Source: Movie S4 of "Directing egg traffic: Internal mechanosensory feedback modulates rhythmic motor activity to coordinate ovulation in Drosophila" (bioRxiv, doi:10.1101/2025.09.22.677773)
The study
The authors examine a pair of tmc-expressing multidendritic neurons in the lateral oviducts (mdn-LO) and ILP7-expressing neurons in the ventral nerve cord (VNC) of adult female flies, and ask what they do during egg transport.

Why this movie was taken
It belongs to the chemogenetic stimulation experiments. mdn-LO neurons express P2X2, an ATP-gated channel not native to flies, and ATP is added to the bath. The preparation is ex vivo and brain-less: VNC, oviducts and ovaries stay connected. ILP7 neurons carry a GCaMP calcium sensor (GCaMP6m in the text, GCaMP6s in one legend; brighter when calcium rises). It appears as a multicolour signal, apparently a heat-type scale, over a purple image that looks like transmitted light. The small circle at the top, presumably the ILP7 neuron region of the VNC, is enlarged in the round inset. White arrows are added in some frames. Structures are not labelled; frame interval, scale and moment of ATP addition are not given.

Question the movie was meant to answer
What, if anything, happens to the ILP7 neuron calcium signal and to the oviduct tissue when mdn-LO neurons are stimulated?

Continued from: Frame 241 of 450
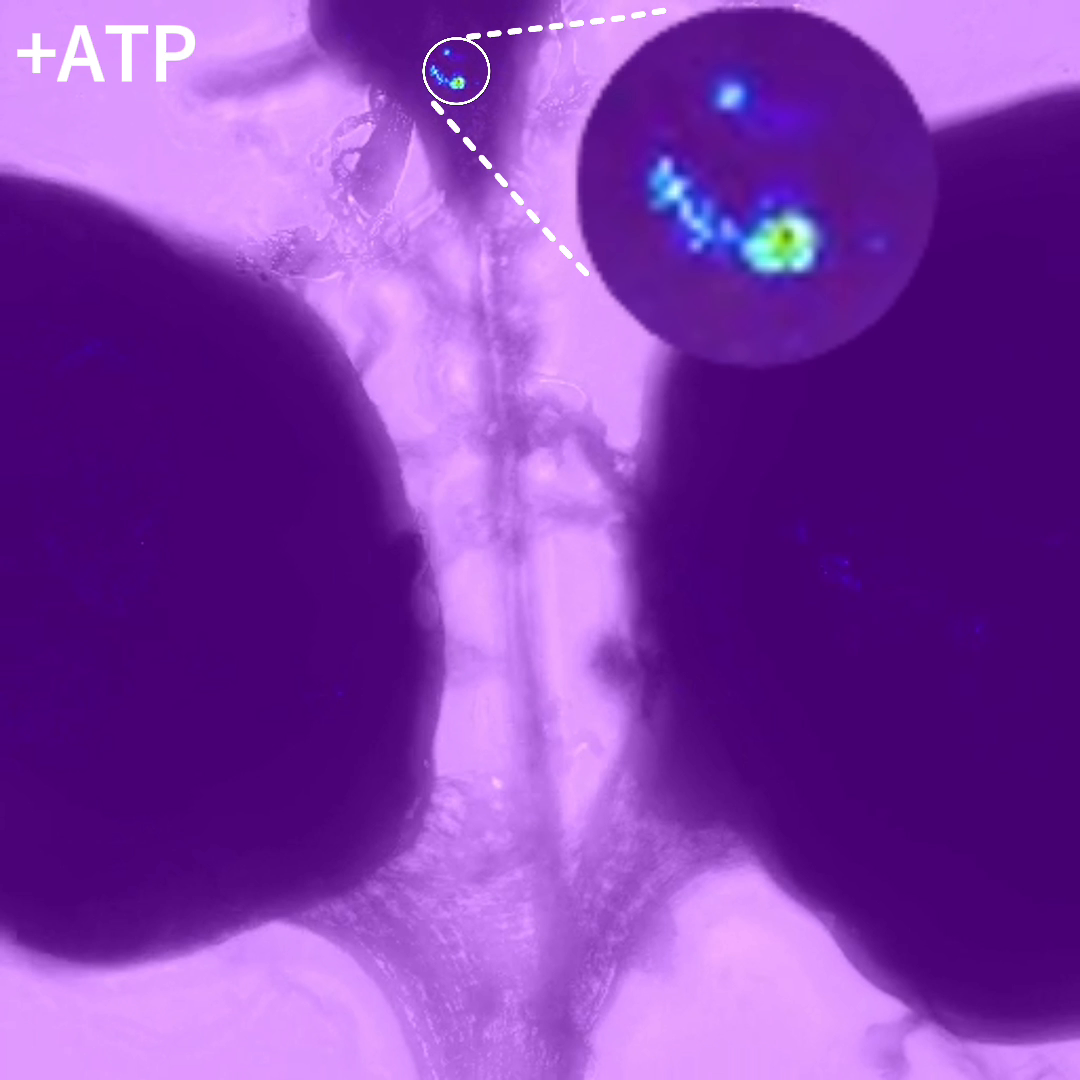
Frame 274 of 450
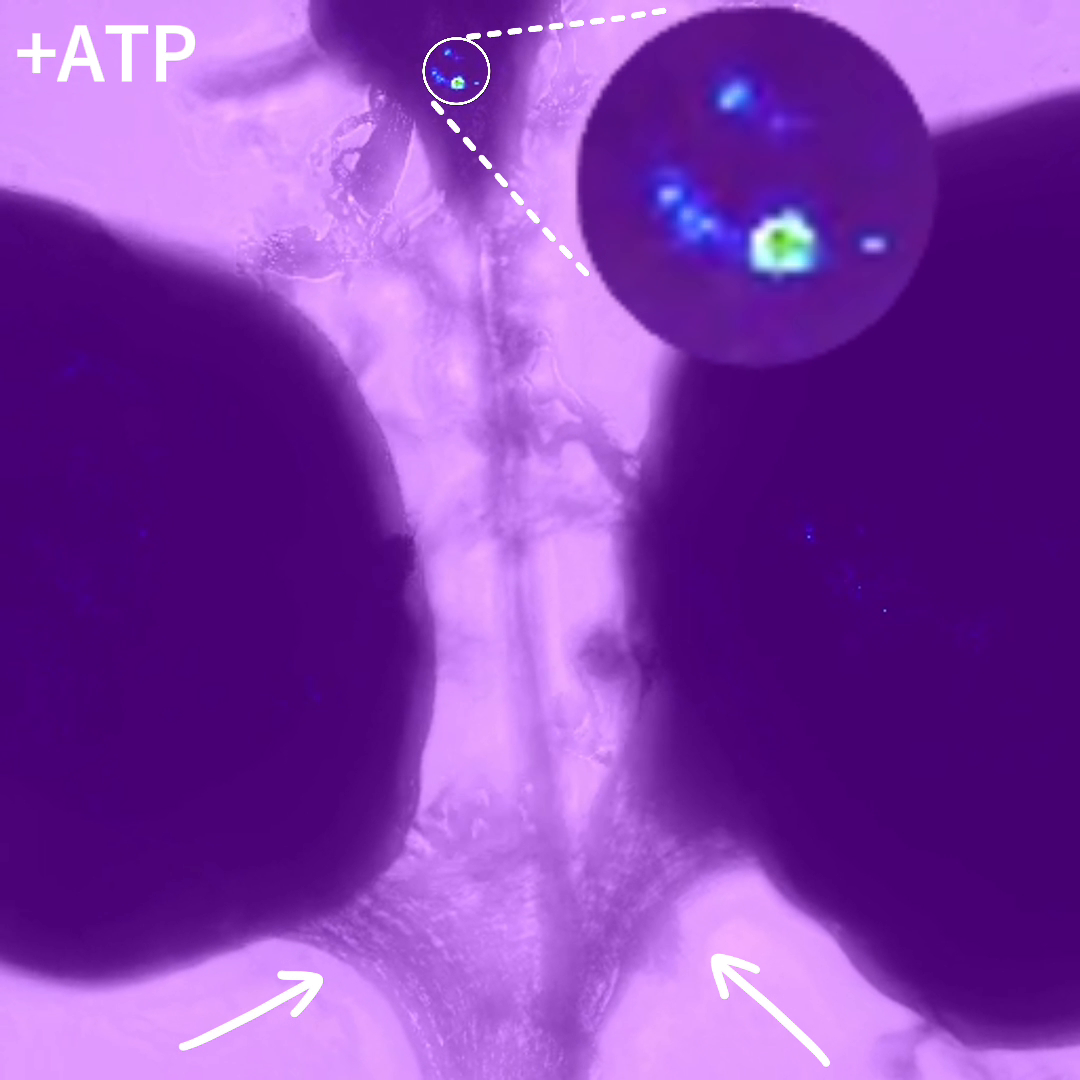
The early ILP7 gain after ATP does not last. In the most active cell or cluster GCaMP loses its hot core, sinks below its baseline range for about a dozen frames, then recovers only to its baseline level. The neighbour also fades back to baseline, and the group further up the VNC keeps a small gain at most, while the outlying spot flares, drops and flares again. Intermittent drive from mdn-LO through the VNC could do this, but so could the ILP7 cells' own activity: in other movies of this study ILP7 neurons rise and fall without added stimulation. No sustained response is present by the end of this interval.

The mobile ovary now slides mainly toward the level of the common oviduct and stays displaced from the midline, while the other follows only slightly. The authors' arrows mark both lateral oviducts, yet only the arm on the mobile side clearly changes, its outer wall moving with the ovary, its base broadening a little more and its upper border looking more folded. Contraction of the arm's circular muscle (PMC1526757) should narrow it, so ovarian sheath tension, relaxation of the arm or passive drift explains this better. The notch flattens, so rolling now seems likelier than the local sheath contraction I favoured. No egg enters.

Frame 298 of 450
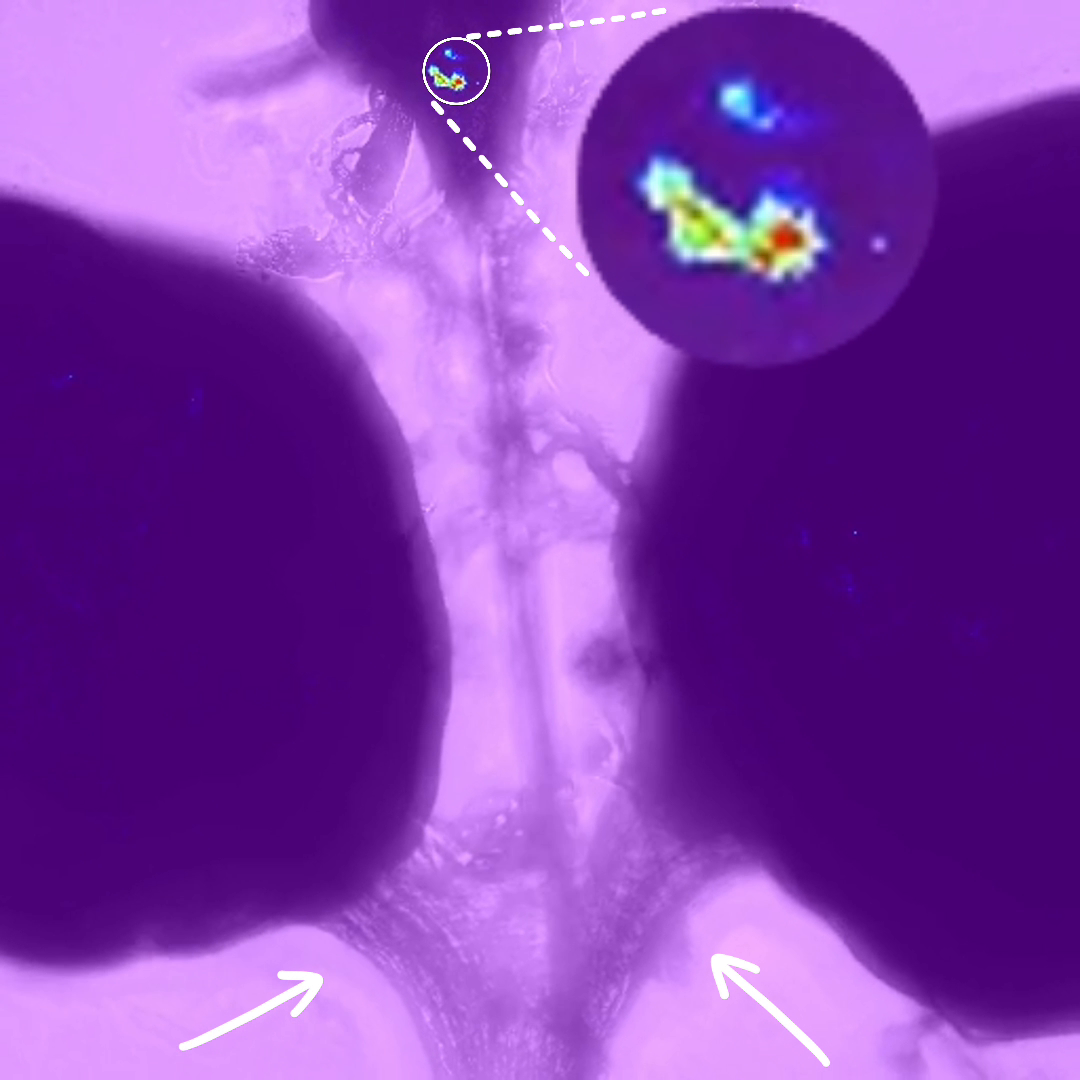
The ILP7 neurons now respond together and far above baseline, the first change that clearly outgrows the flicker. GCaMP starts to rise at about frame 285, roughly 60 frames after the ATP label appeared, climbs first in the most active cell or cluster, and within a few frames rises steeply in the neighbour until the two sites nearly merge; both stay high. The group further up the VNC gains more modestly at the same time and the outlying spot stays weak, so a general focus or brightness change is unlikely. Depolarized mdn-LO neurons recruiting ILP7 cells through the VNC fits this, though ILP7 cells can also become active on their own. The ATP label has gone, but that need not mean washout.

The tissue moves again as calcium climbs. The opposite ovary edges toward the midline during the rise, while the mobile ovary only jitters and edges slightly outward. Then the mobile ovary jumps back toward the midline, reversing its drift, with its lower margin lifting and newly indented, and its oviduct arm narrows at the base. Contraction of the arm's circular muscle, perhaps commanded by ILP7 motor output, could produce the narrowing, as could ovarian sheath contraction or recoil once the pull eases. No egg enters.

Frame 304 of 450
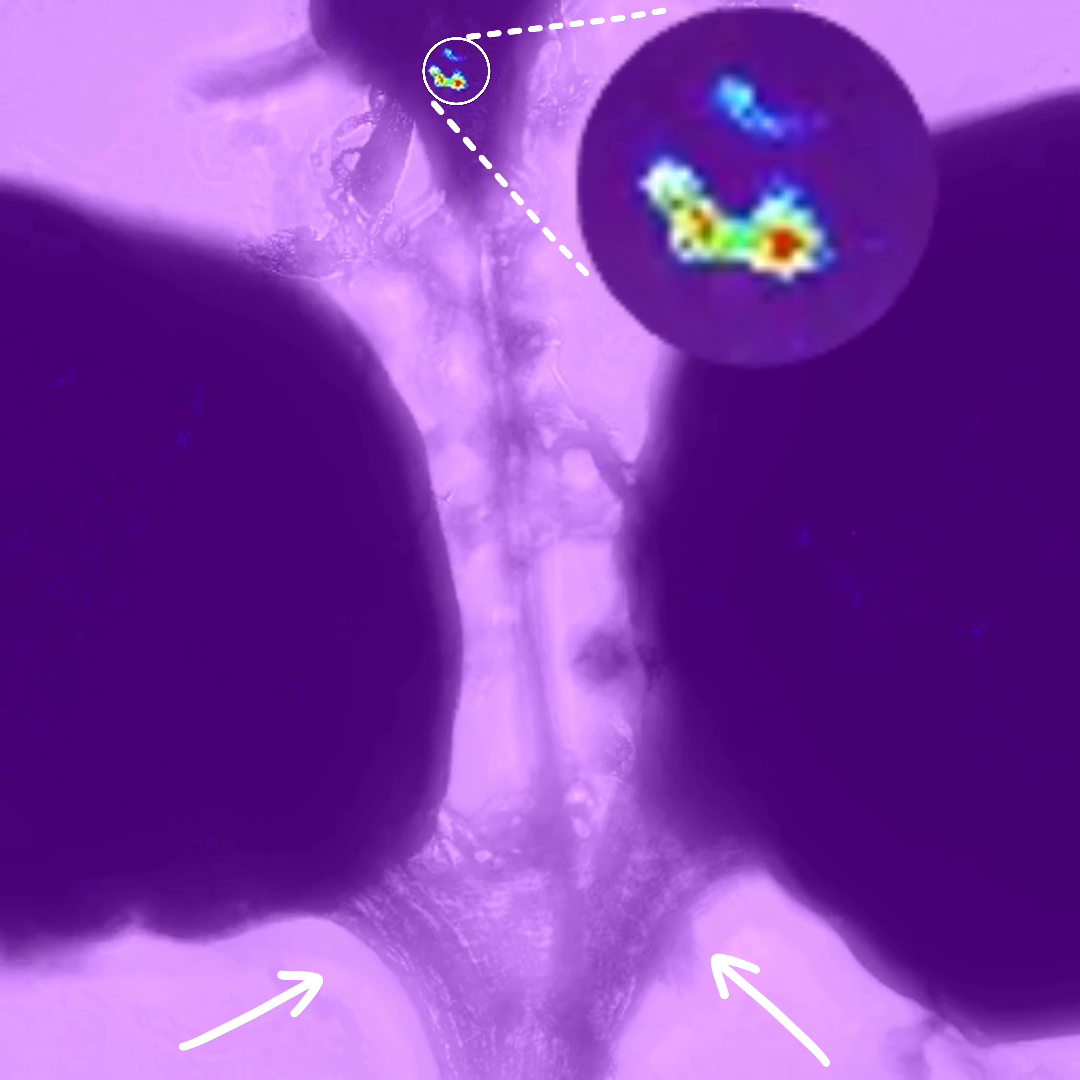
The two main ILP7 sites sustain their response, and the nearby ovary and oviduct keep moving. GCaMP in the most active cell or cluster stays high while the neighbour develops a hot core of its own. The group further up the VNC keeps the smaller gain it has made and the outlying spot flickers out, so mdn-LO drive probably reaches ILP7 cells unequally.

The mobile ovary first moves quickly toward the midline, then nearly stops there while its lower margin keeps lifting toward the VNC and its indentation sharpens. Its oviduct arm moves inward and narrows further at the base, and the tissue between the arms looks more bunched. Contraction of that arm, perhaps through ILP7 motor output, could narrow it this way. But oviduct muscle fibres are circular, with none seen running along the duct (PMC1526757), so the arm should not shorten actively and reel the ovary in; the ovary's travel and lift suggest ovarian sheath contraction or elastic recoil as well.

The opposite ovary shifts slightly outward, in the same direction as the mobile one, so the tissues are partly carried together and its earlier inward movement was not the start of a sustained bilateral pull. No egg enters.

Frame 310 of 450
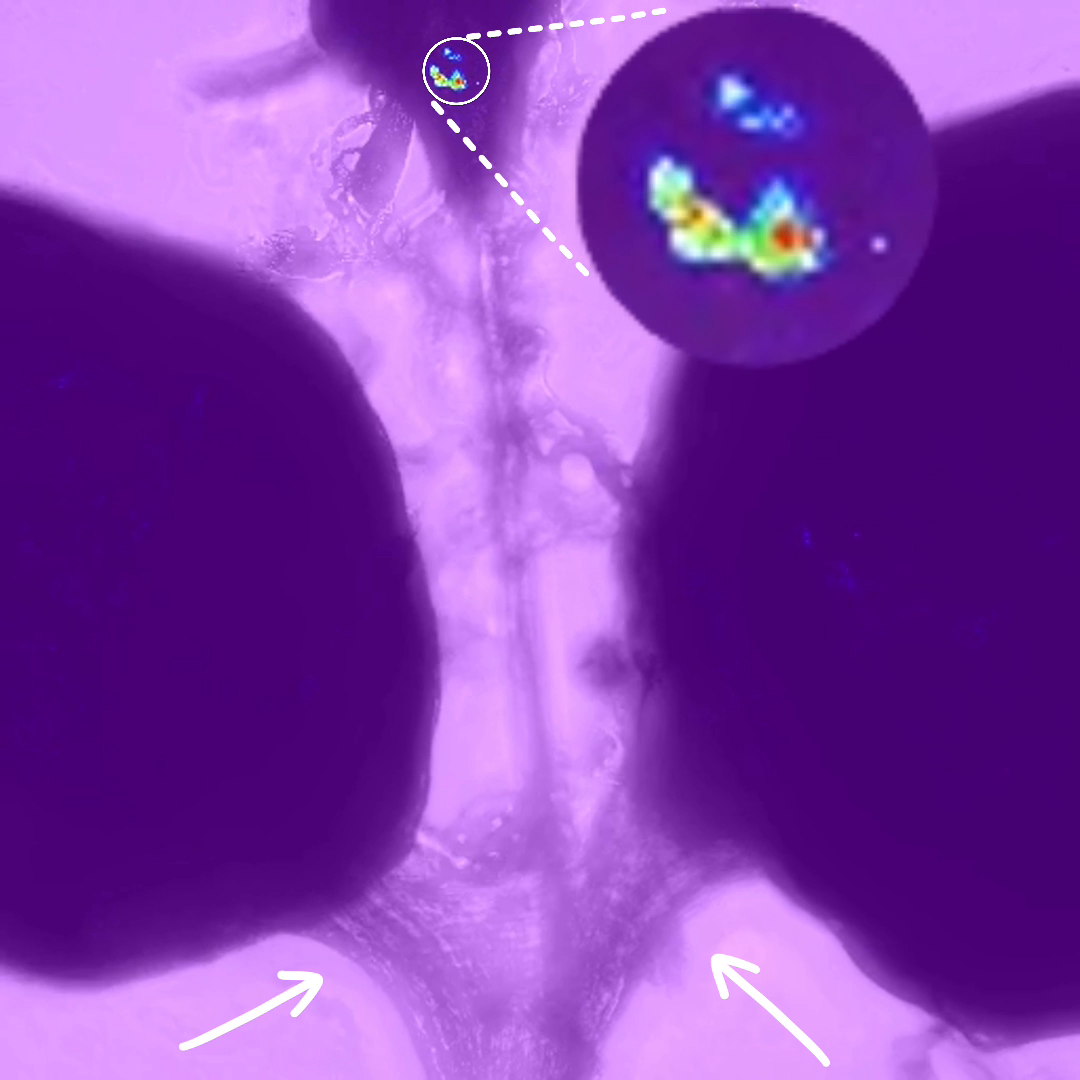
The nearby ovary relaxes from its recent pull while ILP7 activity stays high. Its lower margin descends first, and the deep indentation flattens into a smooth outline with only a brief small bulge. The inner margin then retreats from the midline, fastest at the end. Release of a local ovarian sheath contraction could explain this sequence, which strengthens the sheath contribution I suggested for the lift, though rolling could also hide the indentation.

The oviduct arm on that side lengthens and spreads outward again, and the top of the common oviduct and the overlying nerve strand shift the same way. The ovary is therefore probably dragging the oviduct, although relaxation of the arm's own muscle may help. The opposite arm hardly changes, and no egg enters.

GCaMP remains high at both main ILP7 sites, with hot cores that only flicker. High ILP7 calcium thus accompanies both inward and outward motion, so it does not simply hold the tissue contracted; it might permit contraction–relaxation cycles, or the sheath may be cycling on its own.

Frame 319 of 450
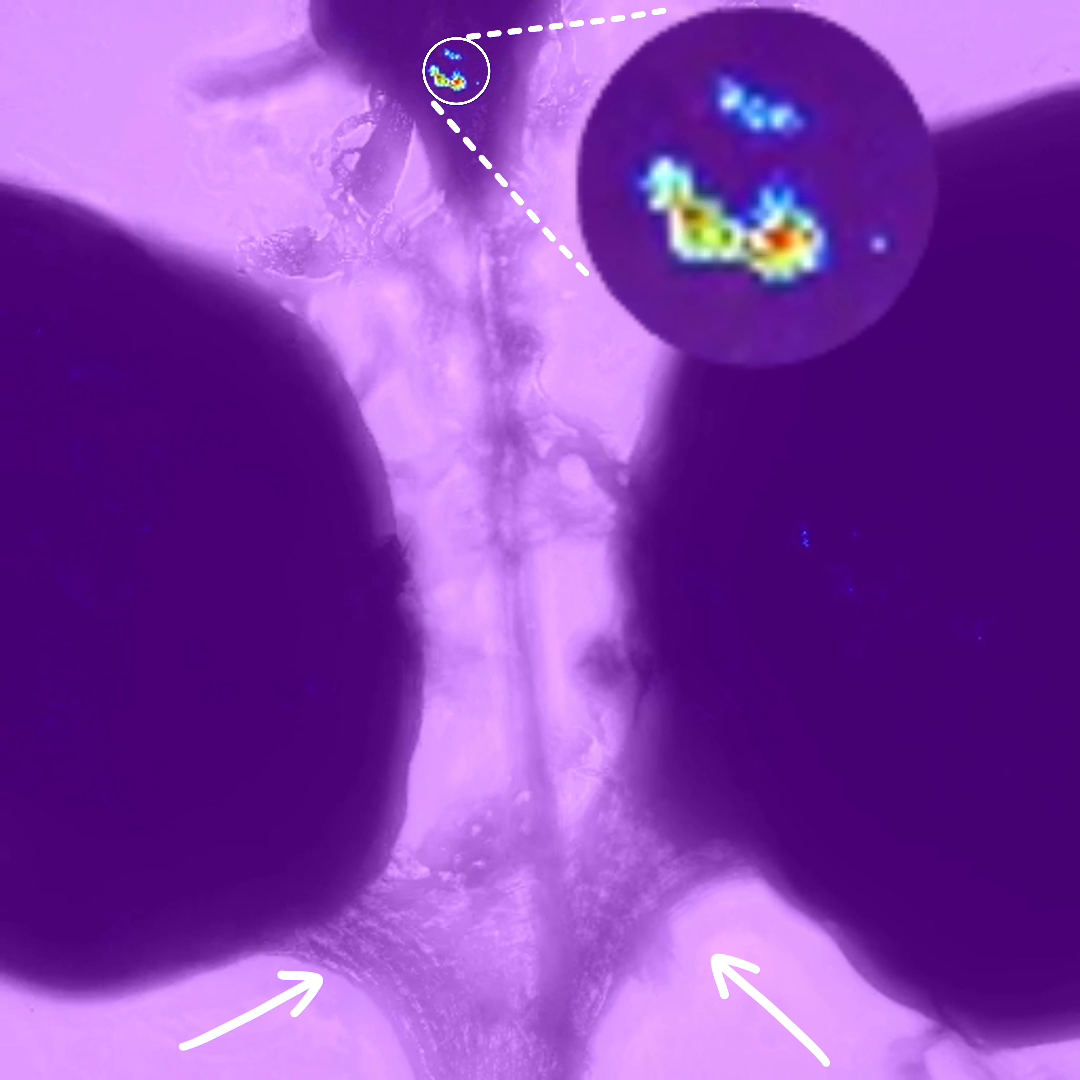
The ovary on the mobile side continues its release, and its oviduct arm is drawn out with it while ILP7 calcium stays high. The lower margin descends early and then almost stops, whereas the inner margin keeps retreating from the midline. As it retreats, a ragged notch opens along that margin, like the one seen during the ovary's earlier outward swing. Its return with the same direction of motion suggests that the ovary is rolling and exposing a particular edge, although sheath relaxation may help drive the roll.

The arm's upper border follows the ovary, and the bunched tissue between the arms spreads out. Relaxing oviduct muscle would yield this way, but so would muscle passively stretched by the ovary. The opposite ovary and arm barely change, and no egg enters.

GCaMP remains strong at both main ILP7 sites, with only flickering cores, and the group further up the VNC stays weak. ILP7 activity is therefore sustained, without visibly tracking this movement.

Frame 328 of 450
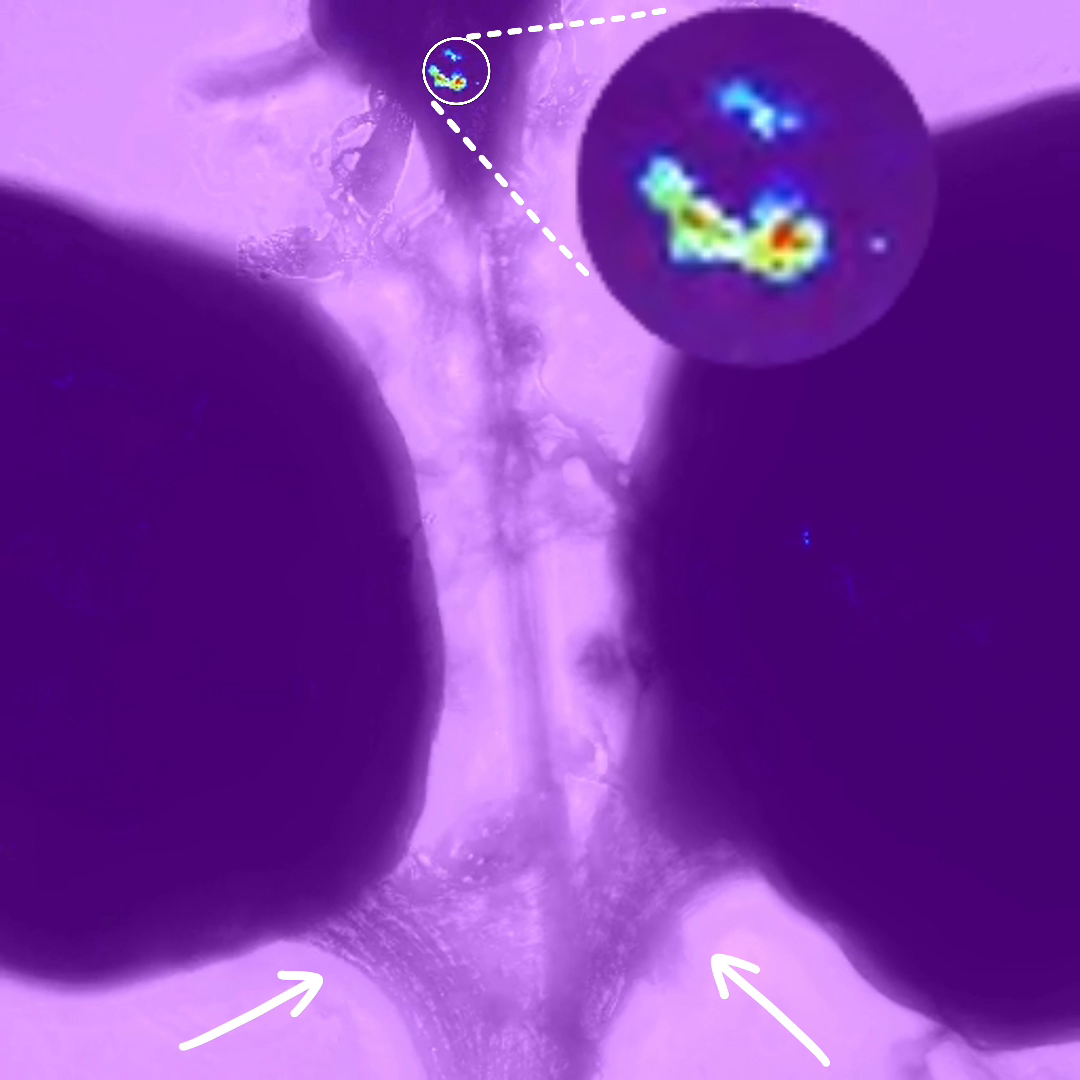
The ovary on the mobile side has stopped releasing and begins a new inward movement while ILP7 activity stays high. Its inner margin edges toward the midline, pauses, then advances faster at the end, and its lower margin lifts slightly. Its oviduct arm moves inward too and looks narrower at the base, with the tissue between the arms more bunched. Renewed shortening of the arm's muscle would do this, as would ovarian sheath contraction or elastic recoil. The other ovary and arm barely change, and no egg enters.

The notch nearly closes, reopens during the pause, then almost disappears as the ovary moves in. Its final loss fits rolling, but the reopening with little net displacement suggests that local sheath movement or brief rocking also contributes, so direction of travel alone does not set it.

GCaMP stays strong at both main ILP7 sites with no clear rise before this reversal. ILP7 drive may therefore sustain a state in which muscle cycles, rather than command each movement.

